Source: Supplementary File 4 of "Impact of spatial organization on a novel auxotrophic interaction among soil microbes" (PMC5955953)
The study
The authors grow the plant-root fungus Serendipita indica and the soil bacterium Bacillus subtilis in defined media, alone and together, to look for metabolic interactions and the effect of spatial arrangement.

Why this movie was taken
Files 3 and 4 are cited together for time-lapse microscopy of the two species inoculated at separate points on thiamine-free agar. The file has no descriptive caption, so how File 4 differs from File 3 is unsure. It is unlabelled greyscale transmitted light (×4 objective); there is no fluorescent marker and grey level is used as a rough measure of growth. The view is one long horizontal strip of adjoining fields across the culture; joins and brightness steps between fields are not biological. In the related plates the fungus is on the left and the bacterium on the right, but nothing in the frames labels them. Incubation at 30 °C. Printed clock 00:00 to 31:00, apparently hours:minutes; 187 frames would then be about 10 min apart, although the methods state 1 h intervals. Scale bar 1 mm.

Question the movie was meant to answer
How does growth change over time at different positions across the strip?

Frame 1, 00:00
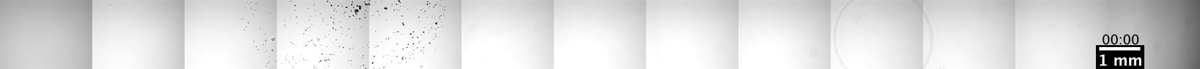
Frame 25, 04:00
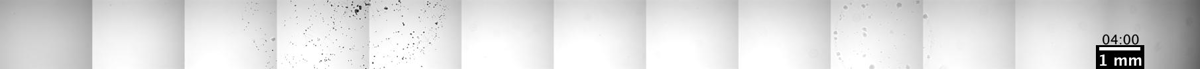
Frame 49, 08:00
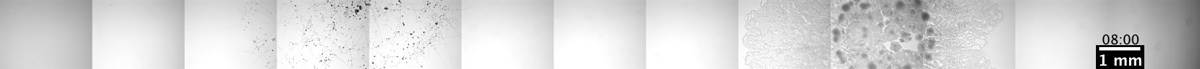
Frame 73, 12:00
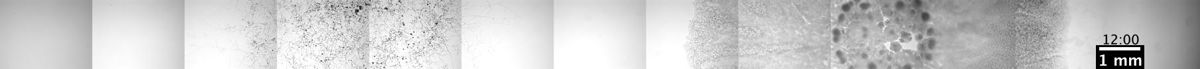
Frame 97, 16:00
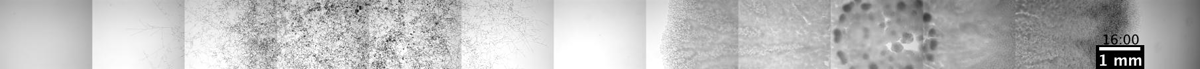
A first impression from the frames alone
The fungus grows densely on all sides although the agar is described as thiamine-free. Seen: hyphae leave near and far edges alike by 08:00, while the bacterial front is millimetres away, and the mesh thickens throughout until 31:00. Established: later work describes S. indica as thiamine-dependent. Earlier notes record that the companion culture (File 3) thickens mainly toward the bacterium. Inference: vitamin came from spores, inoculum or agar, or inoculum density sets how long stores last; redistribution through the mycelium is another route. This strip has no fungus-only part, and the file is uncaptioned.

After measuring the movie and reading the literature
Fungus grows everywhere because its vitamin was added
The fungus thickens on every side of its starting spot most likely because, according to the paper's own supplement, this movie was made on agar with added thiamine (vitamin B1), not on thiamine-free agar.

What cannot be settled comes first. Nobody measured thiamine in this strip, each condition is a single movie, and File 4 began with a denser inoculum than File 3 (3.25 v 1.88 dark pixels per column in the far half, 4.52 v 3.70 in the near half). The cause is therefore read from the authors' caption and from agreement among movies.

The growth itself is real. Serendipita indica cannot make thiamine, so dense growth on all sides would be surprising on thiamine-free agar. At 31 h the inoculum has darkened by 0.77 and the adjoining band by 0.85 on the far side and 0.63 on the bacterium's side; removing clipped pixels leaves this unchanged. Hyphae are visible at both edges at 8 h, when the bacterial front is 341 pixels away.

The puzzle goes once the medium is known. Supplementary Information page 9 captions File 4 as the co-culture 'with thiamine' and File 3 as 'without thiamine'; Methods add 150 ug/l. The first reader named such a record as refuting the idea. The main text cites both files together for one-sided growth, and Fig. 4b shows only the thiamine-free strip, matching File 3.

All four movies fit their captions. Both with thiamine grow densely (Files 2, 4); both without stay sparse away from bacteria (File 1; far side of File 3, 0.04 or less). Plates agree. Small stores do exist: the authors suggest spore-stored thiamine, and File 3 also sprouts from both edges early. Early sprouting therefore cannot separate the media; later thickening does. Trace vitamin could matter, since 1.5 ug/l gives about half-maximal growth, and inoculum density may affect speed. Neither is needed as the main cause.

One detail is left. After about 20 h the near edge of the flank facing the bacterium falls behind the far one, and by 31 h all three bands do, although that half had more spores. Yet the outermost near band slightly leads until 24 h, and bacterial supernatant boosts growth even with thiamine. It is one strip, with no fungus-only match, and B. subtilis strains are already reported to depress this fungus on plates (PMC6930893). Its cause is untested.

Verdict: observation confirmed, interpretation not supported, explanation stated in the source paper; interest low.

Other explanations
1) File 4 truly thiamine-free, with vitamin carried in spores, inoculum or agar. For: limited growth without thiamine, possibly from spore stores; early sprouting on both flanks of File 3; only 1.5 ug/l already gives about half-maximal plate growth, so traces could matter. Against: the caption; stalling in File 1 and far side of File 3. About 2%.
2) Denser inoculum as main cause. For: 3.25/4.52 v 1.88/3.70 dark pixels per column, File 4 v File 3, far/near half. Against: File 1 looks densely inoculated yet stalls, though by eye and at another magnification, not counted. The File 4 to File 3 difference is under 2-fold, against over 15-fold more far-side darkening. About 2% as main cause; a contribution to speed is not excluded.
3) Bacterial thiamine moved through the mycelium. Against: far flank ends denser than near; sprouting starts with the front 341 px away. Under 1%.
4) Captions 3 and 4 swapped. Against: Fig. 4b, labelled thiamine-free, matches File 3. Under 1%.
5) Imaging artefact. Against: hyphae resolved, smooth change, unchanged with clipped pixels removed. Under 1%.

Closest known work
Nearest: PMC5955953 (source, opened): same movie, medium and requirement stated; nothing of the proposed finding is left as new. PMC11440039 (opened at passages): same pair, restates the thiamine need and uses 500 nM thiamine; about nitrogen, not this strip. PMC6930893 (opened at passages): B. subtilis strains inhibit or reduce S. indica on plates; relevant to the lighter bacterium-facing flank; different strains and setup. PMC7574024 (search listing only, not opened): bacterial thiamine and Aspergillus nidulans.

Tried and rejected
Early two-sided sprouting as a sign of hidden thiamine: File 3 does it too. Caption swap: rejected against Fig. 4b. Saturation as the cause of the near-far gap: rejected by recomputing without clipped pixels. Fewer spores on the near side as the cause of the gap: rejected, the near half had more (4.52 v 3.25). Repeated or jumping frames: none large. Not rejected: denser starting inoculum in File 4 as a contributor to speed.

